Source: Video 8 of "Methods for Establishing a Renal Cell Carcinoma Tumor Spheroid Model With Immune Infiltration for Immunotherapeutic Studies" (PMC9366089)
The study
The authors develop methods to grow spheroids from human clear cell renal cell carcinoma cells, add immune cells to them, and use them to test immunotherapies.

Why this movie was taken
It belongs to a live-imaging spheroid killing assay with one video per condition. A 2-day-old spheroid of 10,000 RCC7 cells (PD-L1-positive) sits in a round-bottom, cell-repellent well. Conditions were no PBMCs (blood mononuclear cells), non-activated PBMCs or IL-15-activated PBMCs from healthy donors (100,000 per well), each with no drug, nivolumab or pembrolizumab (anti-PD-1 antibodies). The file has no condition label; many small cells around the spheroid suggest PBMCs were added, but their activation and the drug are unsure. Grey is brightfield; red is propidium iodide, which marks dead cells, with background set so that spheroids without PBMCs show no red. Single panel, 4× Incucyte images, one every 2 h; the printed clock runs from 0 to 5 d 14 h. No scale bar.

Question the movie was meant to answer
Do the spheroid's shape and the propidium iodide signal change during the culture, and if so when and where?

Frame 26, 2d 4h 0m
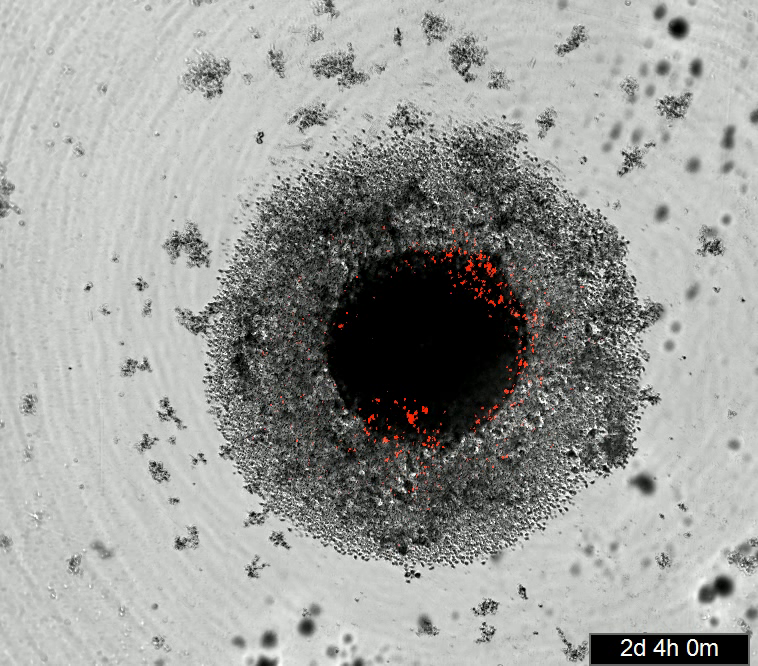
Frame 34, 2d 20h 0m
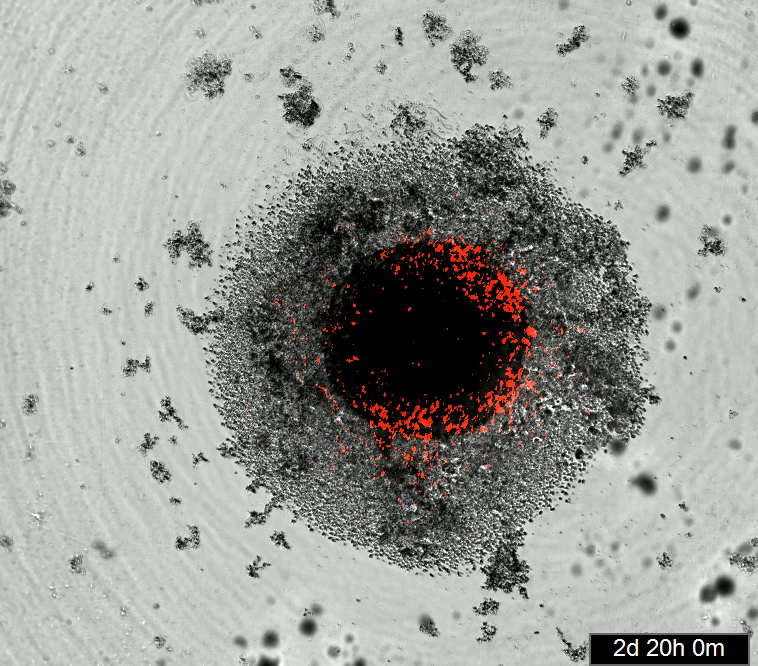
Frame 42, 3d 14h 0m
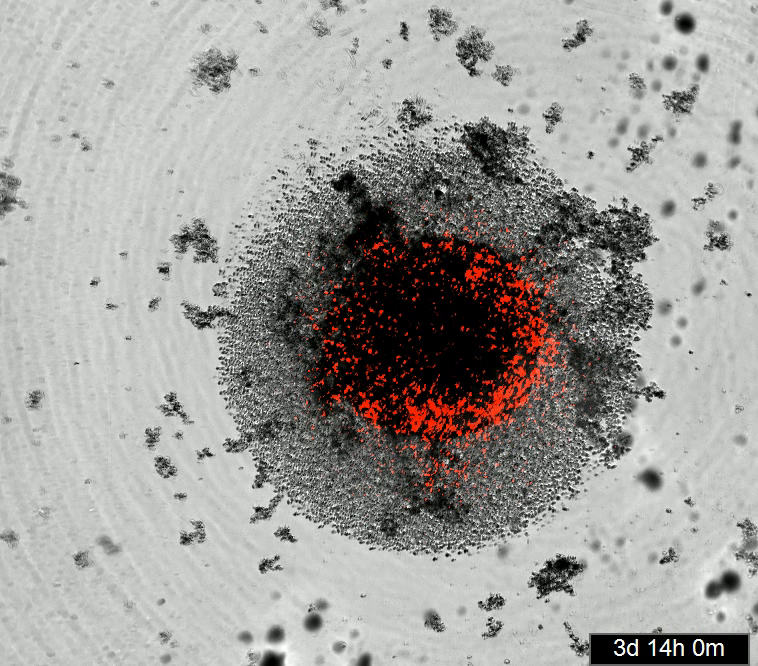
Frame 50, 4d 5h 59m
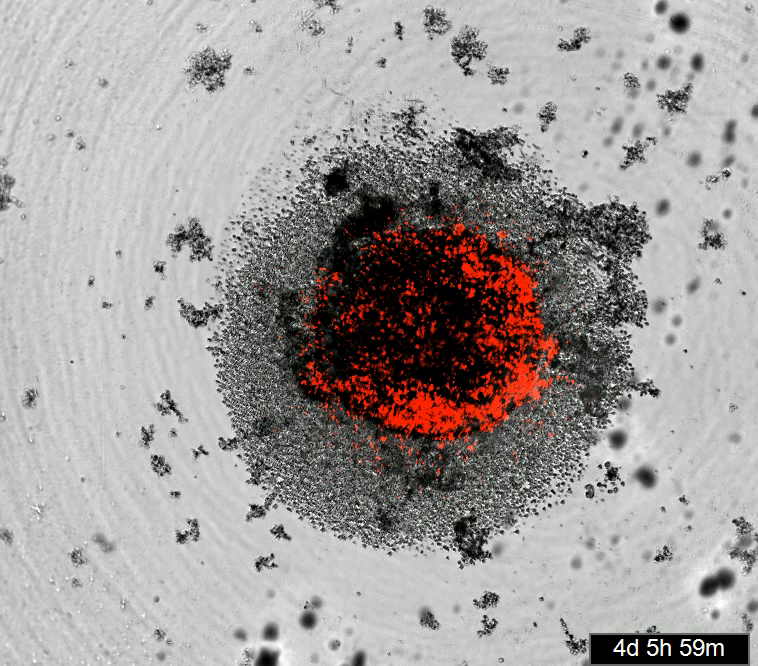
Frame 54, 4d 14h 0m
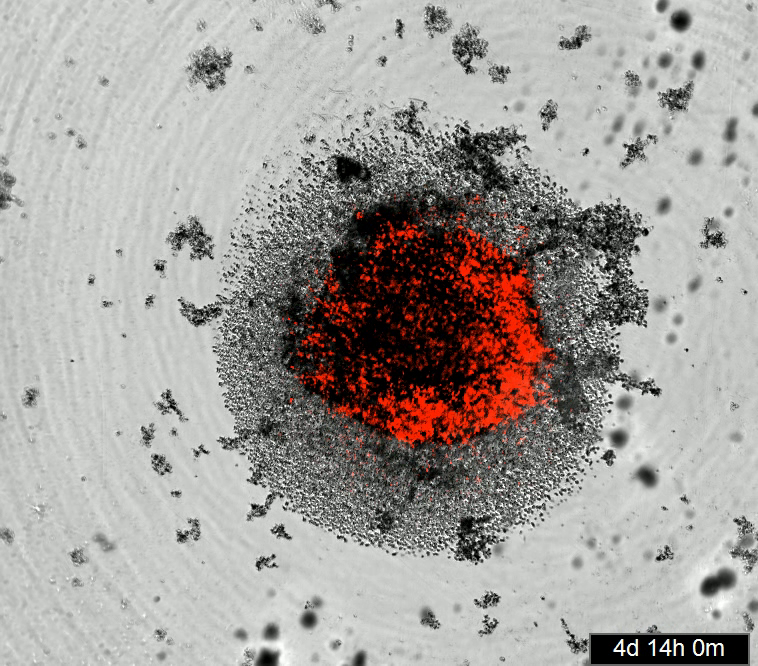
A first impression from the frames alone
A PBMC clump leaves the collar upslope as a unit, changes shape and later returns. Seen: the clump condenses near the collar edge, protrudes by 2 d 18 h, is detached by 3 d 6 h, elongates at 3 d 16 h, rounds up again at 3 d 18 h, and a clump is back at the collar edge by 3 d 22 h. Moving outward opposes the slope and occurs without a field jump. Identity on return is probable. Inference: cells in the clump may pull collectively, perhaps along a fibre or scratch near the path, or respond to a changing chemokine balance. Convection could also carry a loosely held clump.

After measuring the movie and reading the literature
Immune cell clump leaves the crowd and returns
In one well, one clump of blood immune cells separated from the crowd around a tumour spheroid, changed shape and shifted while its neighbours stayed still, and was most likely back in the crowd within about a day; whether it moved itself or was carried is untested.

The cause of this movement cannot be tested on these files: that needs passive beads or killed clumps, an actin or integrin block, and imaging every minute. What is seen is one event. One clump, in one of four PBMC movies, leaves the collar, moves outside it and is most likely back within about a day.

After alignment on fixed marks, a dense patch inside the lower collar (frame 30) protrudes at frame 34 and separates from frame 36, with trailing cells and one step back at frame 37. From frames 39 to 45 it shifts sideways by about 4-23 px per interval. Between frames 45 and 46 it moves about 83 px and is inside the collar margin again. There was no field jump then, and 99 matched objects moved a median of 0.6 px; 15 of 114 were not matched. The exit site lost 809 units of optical density and the return site gained 769, with a dark core appearing from nothing. Identity is therefore strong but inferred. The clump later disperses into the collar, by frames 63-65.

The clump reshapes, reaches to fixed aggregates, covers one that vanishes and leaves two others. It is propidium iodide-negative in nearly every frame sampled. A second clump in the same well merges, compacts and enters the collar. In Video 5 one clump leaves the edge, takes up two aggregates and re-tethers, judged by eye. Videos 6 and 9 showed mobile edge clumps but no round trip.

These features favour a body of living cells moved by its own cells' crawling, about 0.55. Evidence against is real. In wells without PBMCs, debris swings around the spheroid, and the spheroid itself steps by up to 8.6 and 19.1 px, the latter perhaps inflated by a defocused frame. The still neighbours may be stuck. The return could be a slide. The sideways path shows no preference for going upslope, and the slope was not measured. Part of the growing distance from the spheroid is the spheroid's own shift. Chemokine switching and fibre guidance have no support.

Figure 6, all three supplements and the text passages searched do not describe the event. The nearest opened paper, PMC6891905, already shows CAR T cell clusters that merge and carry tumour cells. What remains new is one departure and probable return of a PBMC clump, in a well that is probably non-activated, on non-adhesive plastic: a modest case, cause open.

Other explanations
1. Passive transport of a loose clump by convection, handling or gravity: about 0.32. For: in no-PBMC Video 7 the light-debris direction swings 84 to 162 to 63 to 180 degrees over f24-54; spheroid steps reach 8.6 px (Video 4) and 19.1 px (Video 7; the maximum may include defocused f34), medians 3.1 and 5.1 px. PMC6891905 names convection drift of CAR T cells. Against: the neighbours stay put, the clump reshapes and takes up another aggregate. But the neighbours may be stuck, so they are not a clean passive control, and the first reader's refuting test (passive particles making the same trip) is not settled.
2. The collar squeezes or sheds a dense patch, which later falls back: about 0.10. For: it starts inside the collar and loses optical density at first (1152 at f35 to 829 at f40), as loose cells are shed. Against: it moves sideways with no visible collar contact in f41-45, 8 h.
3. Chemokine switch or fibre guidance: about 0.02. It touches a strand at f43 and leaves; no gradient measured.
4. Stage shift, splice or mistaken identity: about 0.01.

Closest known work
Nearest, PMC6891905 (opened, passages): CAR T cells form small clusters that merge on tumour islands, and tumour cells are 'carried around by the CAR T cell clusters'. Same: mobile, merging lymphocyte clusters beside tumour. Differs: activated CAR T cells, flat chambers built to remove convection, under a day. What is left as new: one clump leaving an immune collar into empty non-adhesive well and most likely returning.
PMC7669268 (opened, passages): cytotoxic T cells swarm to tumouroids by CCL3/CCL4; single cells converging in collagen, not a clump leaving.
PMC5225448 (opened, passages): NK cell clusters aid activation; no cluster travel in those passages.
PMC3422298 (search opening only): motile cells aggregate by contact and transport.
From memory, a lead only: motile clusters of malignant lymphocytes that run or rotate; checks did not retrieve them, so novelty may be overstated.

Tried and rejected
Stage drift and field jump: rejected. Movement shared by neighbours: rejected for matched objects. Identity swap: unlikely. Texture segmentation merged clump and collar on contact, so a seeded dark-blob tracker was used; seeds were placed by eye, the threshold differs inside and outside the collar, so areas are not comparable, and contours in f29-30, f37 and f53-54 are rough. Passive flow was tested in no-PBMC wells and was found, so it stays as main rival; its debris angle comes from a noisy annulus and gives direction only. Not tested: cause; tracking in Videos 5, 6, 9; Videos 1-3.

